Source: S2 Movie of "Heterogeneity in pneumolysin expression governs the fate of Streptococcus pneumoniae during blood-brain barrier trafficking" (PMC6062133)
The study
The authors infect cultured human brain microvascular endothelial cells (hBMECs), a model of the blood-brain barrier, with Streptococcus pneumoniae (SPN). They study what happens to the bacteria inside the cells and what part the pore-forming toxin pneumolysin plays.

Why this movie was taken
It is one of two live recordings following wild-type SPN in galectin-8-marked compartments. The bacteria constitutively express tRFP (red). The hBMECs stably express YFP-Gal8 (green); galectin-8 is a cytosolic protein that binds glycans exposed on the inner face of damaged vacuoles. Panels, left to right: merged, tRFP-SPN, YFP-Gal8. A white arrowhead appears in each panel, presumably marking the bacterium being followed (not explained in the caption). Spinning disc confocal, one frame every 5 min; the printed clock runs from 0 to 95 min, with imaging started at 3 h post infection. Scale bar 2 µm.

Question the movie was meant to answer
How do the signal of a bacterium and the galectin-8 signal at the same place behave over time, separately and relative to each other?

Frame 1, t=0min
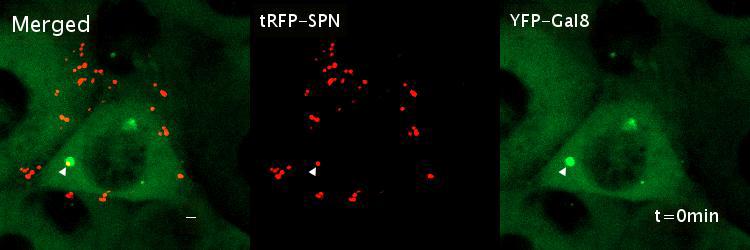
The endothelial cell at the centre has taken up a pneumococcus whose vacuole is already damaged when recording starts, 3 h post infection. Internalised pneumococci begin inside membrane vacuoles whose sugar chains face inward, hidden from the cytosol. Pneumolysin binds membrane cholesterol and forms pores, so it is the likely source of the damage, though this frame cannot show that. Once the membrane is breached, cytosolic galectin-8 can bind the exposed glycans; in *Salmonella*-infected cells it then recruits the autophagy receptor NDP52.

YFP-Gal8 is mostly diffuse in the cytosol and weaker over the nucleus, the unrecruited pool. Beside the nucleus it concentrates in a compact body about 2 µm across, wider than the single tRFP-positive coccus at its edge. The coat therefore probably marks a roomy vacuole or clumped damaged membrane rather than a tight sleeve around the bacterium. Other Gal8 accumulations near the nucleus have no detectable bacterium, so they could be other damaged endolysosomes or remnants of earlier events. Most pneumococci in the field lack Gal8; they may lie in intact vacuoles, be free in the cytosol, or be attached outside.

The recording will test whether the marked bacterium keeps its tRFP while its compartment keeps Gal8, or whether one outlasts the other.

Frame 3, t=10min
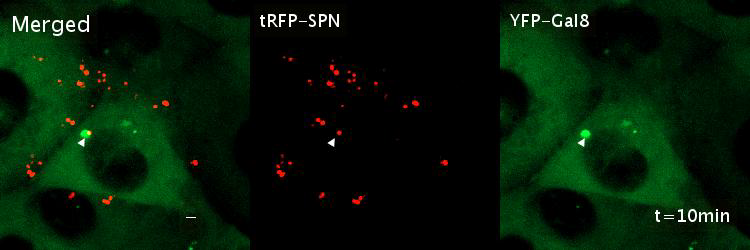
The endothelial cell moves the damaged compartment and its pneumococcus together. They travel about 6 µm along the side of the nucleus in 10 min, mostly in the first 5, while nearby Gal8-negative bacteria shift much less and the nucleus stays within about half a micrometre of where it began. Cell drift therefore cannot explain it. Microtubule motors probably carry the compartment, though cytoplasmic rearrangement is possible.

YFP-Gal8 stays concentrated there and the bacterium keeps its tRFP, so neither signal has outlasted the other. The coccus goes from one edge of the Gal8 body, to overlapping its middle, to the nuclear side. Either the whole body turned or the coccus moved within or along it, which fits a loose association rather than a tight coat.

The bacterium-free Gal8 patch beside the nucleus is still strong at 5 min but faint by 10, with a small punctum nearby. That could be Gal8 release, breakup of damaged membrane, or movement out of the confocal plane. Galectin accumulations in the same cell need not persist equally.

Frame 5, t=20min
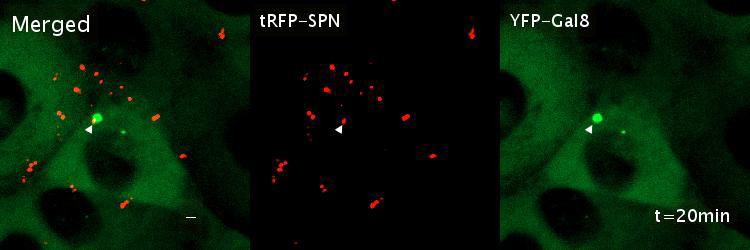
The endothelial cell keeps the pneumococcus and its Gal8-positive compartment together, but their arrangement changes. The Gal8 body travels roughly 4 µm further around the flank of the nucleus, in the same sense as before, while the nucleus stays nearly in place. Its distance from the nucleus grows by only about 0.5 to 1 µm and its distance from the cell margin hardly changes, so the path follows the nuclear surface and is not a run outward. Cytoskeletal transport remains the likely cause.

The coccus lies on the outer side of the Gal8 body at 15 min, then on its opposite flank at 20. Over that second step the bacterium moves only about 0.6 µm while the Gal8 body slides past it by about 2.3 µm. This supports a loose association, perhaps a coccus inside a roomy vacuole or tethered to damaged membrane, and argues against a tight coat.

Both signals persist: Gal8 is still concentrated, in a rounder body, and the bacterium keeps its tRFP. Its outline is now elongated, which could be a reoriented pair or early division; the resolution cannot say.

The diffuse bacterium-free Gal8 patch is gone by 15 min while its neighbouring punctum remains. A general loss of focus is therefore less likely, favouring breakup, Gal8 release or local movement.

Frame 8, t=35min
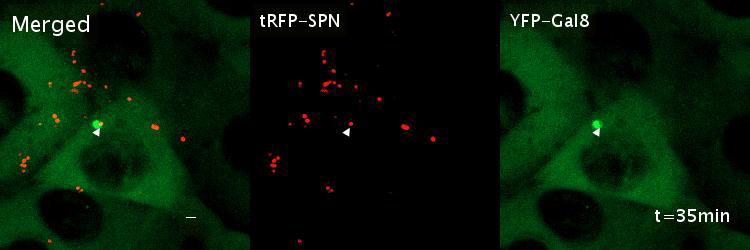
The endothelial cell first draws the damaged compartment back about 2 µm along the nucleus by 25 min, then holds it almost still, with steps of only about 0.5 µm to 35 min. The net shift over 15 min is just over 1 µm, so the earlier fast transport has reversed and then paused, perhaps because the compartment is tethered or has lost its motors.

The pneumococcus changes sides again by 25 min, when the Gal8 body is briefly elongated, then stays at the opposite edge through 35 min. That settled contact suggests attachment to the damaged membrane or confinement within it.

YFP-Gal8 stays concentrated. The bacterium's tRFP still has an elongated outline at 25 min, then drops by about a third to one small, round spot at 30, and holds. Its neighbours do not dim over that step, so the change is local. There is no sign that the elongation led to division. A pair turning on end, one coccus leaving the plane, or partial loss of tRFP would all fit, so this is not yet evidence of killing.

The bacterium-free Gal8 punctum is still concentrated at 25 min and gone by 30. The nuclear edge is blurred from 25 min, so a focal shift may contribute to both losses.

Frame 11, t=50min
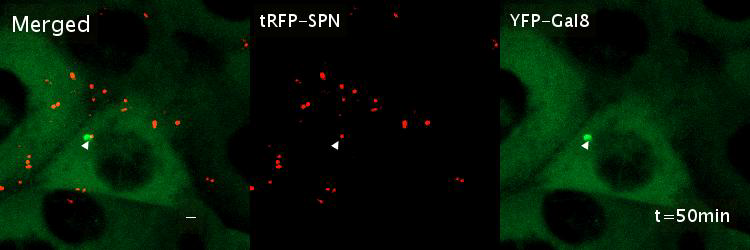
The endothelial cell is moving the damaged compartment again, slowly, with its pneumococcus still attached or enclosed. The pair travels about 3 µm in 15 min around the flank of the nucleus, in steps of about 1 to 1.5 µm rather than the early fast run. The nucleus stays nearly in place until 45 min and shifts about 1.5 µm the other way only by 50, after the compartment has made most of its move. Weak motor transport therefore fits better than cytoplasm being displaced by a shifting nucleus, though local flow is not excluded.

The settled contact I described at 35 min did not last: the coccus overlaps the Gal8 body at 40 and 45 min, then lies at its nuclear edge by 50. A turning compartment or a bacterium moving within it remains likely, and the membrane association still looks loose.

YFP-Gal8 stays concentrated, so exposed glycans are probably still there; the slightly smaller body at 50 min is not yet a trend. The bacterium's tRFP remains a small spot. Having held for about 20 min, it argues against rapid ongoing degradation, though retained tRFP does not prove viability.

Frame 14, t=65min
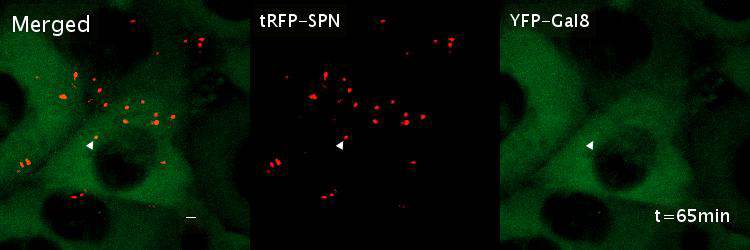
The damaged compartment loses its concentrated galectin-8 while its pneumococcus keeps its tRFP, so the two signals now separate. At 55 min YFP-Gal8 has shrunk to a small, weaker spot overlapping the coccus; by 60 it is barely above the cytosol, and at 65 none is distinguishable. After at least 50 min of persistence, most of the loss takes 5–10 min. The slightly smaller body at 50 min may have been its start.

The diffuse Gal8 pool remains, so bleaching or loss of the reporter cannot explain this. The coccus stays in view beside the nucleus, which makes a focal shift less likely, though a loosely attached body could have left the plane.

The damaged membrane may have been dismantled or shed, leaving the bacterium in the cytosol. Alternatively, autophagic capture and acidification could degrade Gal8 or quench acid-sensitive YFP while sparing tRFP. Without membrane or pH markers, these remain guesses. Gal8 loss therefore does not by itself show bacterial killing or escape.

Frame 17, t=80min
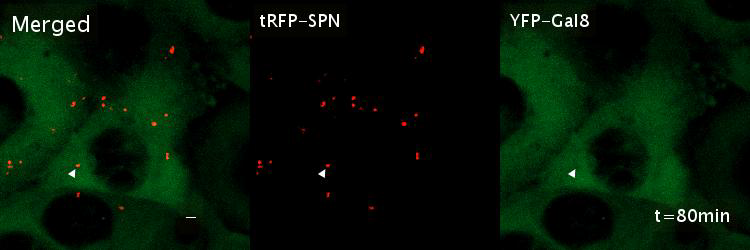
The pneumococcus stays without a Gal8 coat and keeps its tRFP, so the separation seen by 65 min has now lasted at least 15 min. No YFP-Gal8 gathers again around the marked coccus, though the diffuse cytosolic pool remains. Transient defocus of the coat is therefore less likely, and exposed glycans no longer seem to be recruiting detectable Gal8 there.

If the marked spot is one bacterium throughout, the endothelial cell carries it about 2 µm by 70 min, then about 5.5 µm past the flank of the nucleus and out into the cytoplasm by 75, and about 2 µm back toward the nucleus by 80. Pneumococci do not swim, so a motor-driven compartment without Gal8 is plausible, but so is a cytosolic coccus carried by cytoplasmic movement. The long step leaves identity uncertain: at 70 min a faint spot already lies nearer the later position.

The marked coccus dims somewhat at 70 and 75 min and recovers by 80. Across the field, total tRFP falls by nearly half between 65 and 70 min and stays low, while the nuclear profile widens, so part of the fading probably reflects a change of focal plane. Persistent tRFP gives no sign of rapid degradation of the marked bacterium but does not establish viability.

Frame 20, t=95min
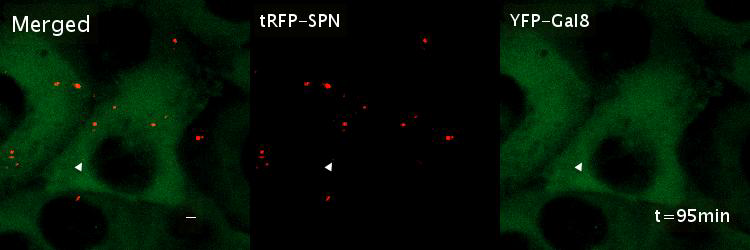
The marked pneumococcus now loses its detectable tRFP, about 25–30 min after its galectin-8 coat became indistinguishable. The coccus is still bright at 80 min, is a barely visible speck beside the nucleus at 85, about a tenth of its former peak, and cannot be found at 90 or 95. No YFP-Gal8 gathers there, so there is no sign of fresh glycan exposure large enough to detect.

This order, Gal8 first and tRFP later, would fit bacterial destruction after the coat is lost. The coccus might lyse in an acidified autophagic compartment, or be attacked in the cytosol after its membrane is shed; neither is shown here.

Other pneumococci that can be followed from 80 to 85 min dim only by about a tenth, so bleaching cannot explain so sudden a loss. Fewer and fewer are visible across the field, however, and a Gal8-negative bacterium on the far side of the nucleus also fades to almost nothing by 95. Movement out of the plane therefore remains possible, although the nuclear edge softens only slightly. The persistence I described at 80 min did not last, but disappearance alone does not prove killing.

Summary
The endothelial cell takes up pneumococci in vacuoles. When a vacuole membrane is breached, probably by pneumolysin, cytosolic galectin-8 binds the exposed glycans. In *Salmonella*-infected cells, this recruits autophagy machinery (PMC6693467); in fibroblasts, NDP52 recruitment to pneumococci also needs galectin-8 (PMC6957511).

At 0 min the marked pneumococcus already lies against a concentrated YFP-Gal8 body, so the breach came before recording. The cell moves the pair about 6 µm along the nucleus by 10 min, probably on microtubules, and 4 µm further around it by 20, then draws it back 2 µm and nearly stops at 25–35 min. The Gal8 body persists to 50 min while the coccus changes sides. The tRFP outline, elongated at 20–25 min, is a small round spot by 30.

YFP-Gal8 shrinks at 55 min, is barely detectable at 60 and gone by 65, although the diffuse pool remains. The coccus keeps its tRFP to 80 min, is a speck at 85, and is not found at 90–95. Coat loss followed by bacterial destruction would fit, but neither membrane removal nor killing is shown.

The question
The movie answers partly. The two signals travel together from 0 to 50 min, though they overlap only in part. Galectin-8 goes first: concentrated at 50, weak at 55, absent by 65 min, with no return. tRFP outlasts it by about 25 min, bright to 80, faint at 85 and absent at 90–95. In the companion recording of wild-type bacteria the order is reversed: tRFP fades over roughly 120–185 min while Gal8 is still concentrated at the same place, and Gal8 weakens afterwards. Loss of the coat is therefore not a necessary step before a bacterium loses its signal.

The galectin-8 loss is clear, because the bacterium is still visible at 65 min. The tRFP loss is less certain: the track is ambiguous around 70–75 min, and the bacterium may have left the focal plane. Field-wide tRFP declines through the recording, but bacteria followed from 80 to 85 min dim only by about a tenth, so bleaching alone does not explain the sudden loss. This is one bacterium, Gal8 recruitment was missed, and the mechanism remains open.

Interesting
1. The Gal8 body is wider than the coccus, which changes sides (0–50 min). Galectin-8 may mark a roomy vacuole or clumped membrane rather than a tight coat. Moderately sure; test with a membrane marker and fast z-stacks, or correlative electron microscopy.

2. Gal8 also gathers beside the nucleus without a detectable bacterium: a diffuse patch gone by 15 min and a punctum gone by 30, both before the marked one. Released pneumolysin might damage other endolysosomes, whose repair could be quicker. The difference in persistence is fairly clear, though focus may contribute; the cause is a guess. Compare uninfected cells, pneumolysin-deficient bacteria and purified toxin, with LAMP1 and ESCRT markers.

3. Fewer tRFP-positive spots are visible at 95 min (about 9) than at 0 or 65 (about 21–22), including ones without visible Gal8. Some may be cleared without a Gal8 stage, or after one that ended before recording. Low confidence, since bacteria move, focus shifts and bleaching may add; the companion recording shows a similar field-wide decline. Count whole-cell volumes over time, with inside/outside staining, a pH sensor, and autophagy or lysosomal acidification blocked.

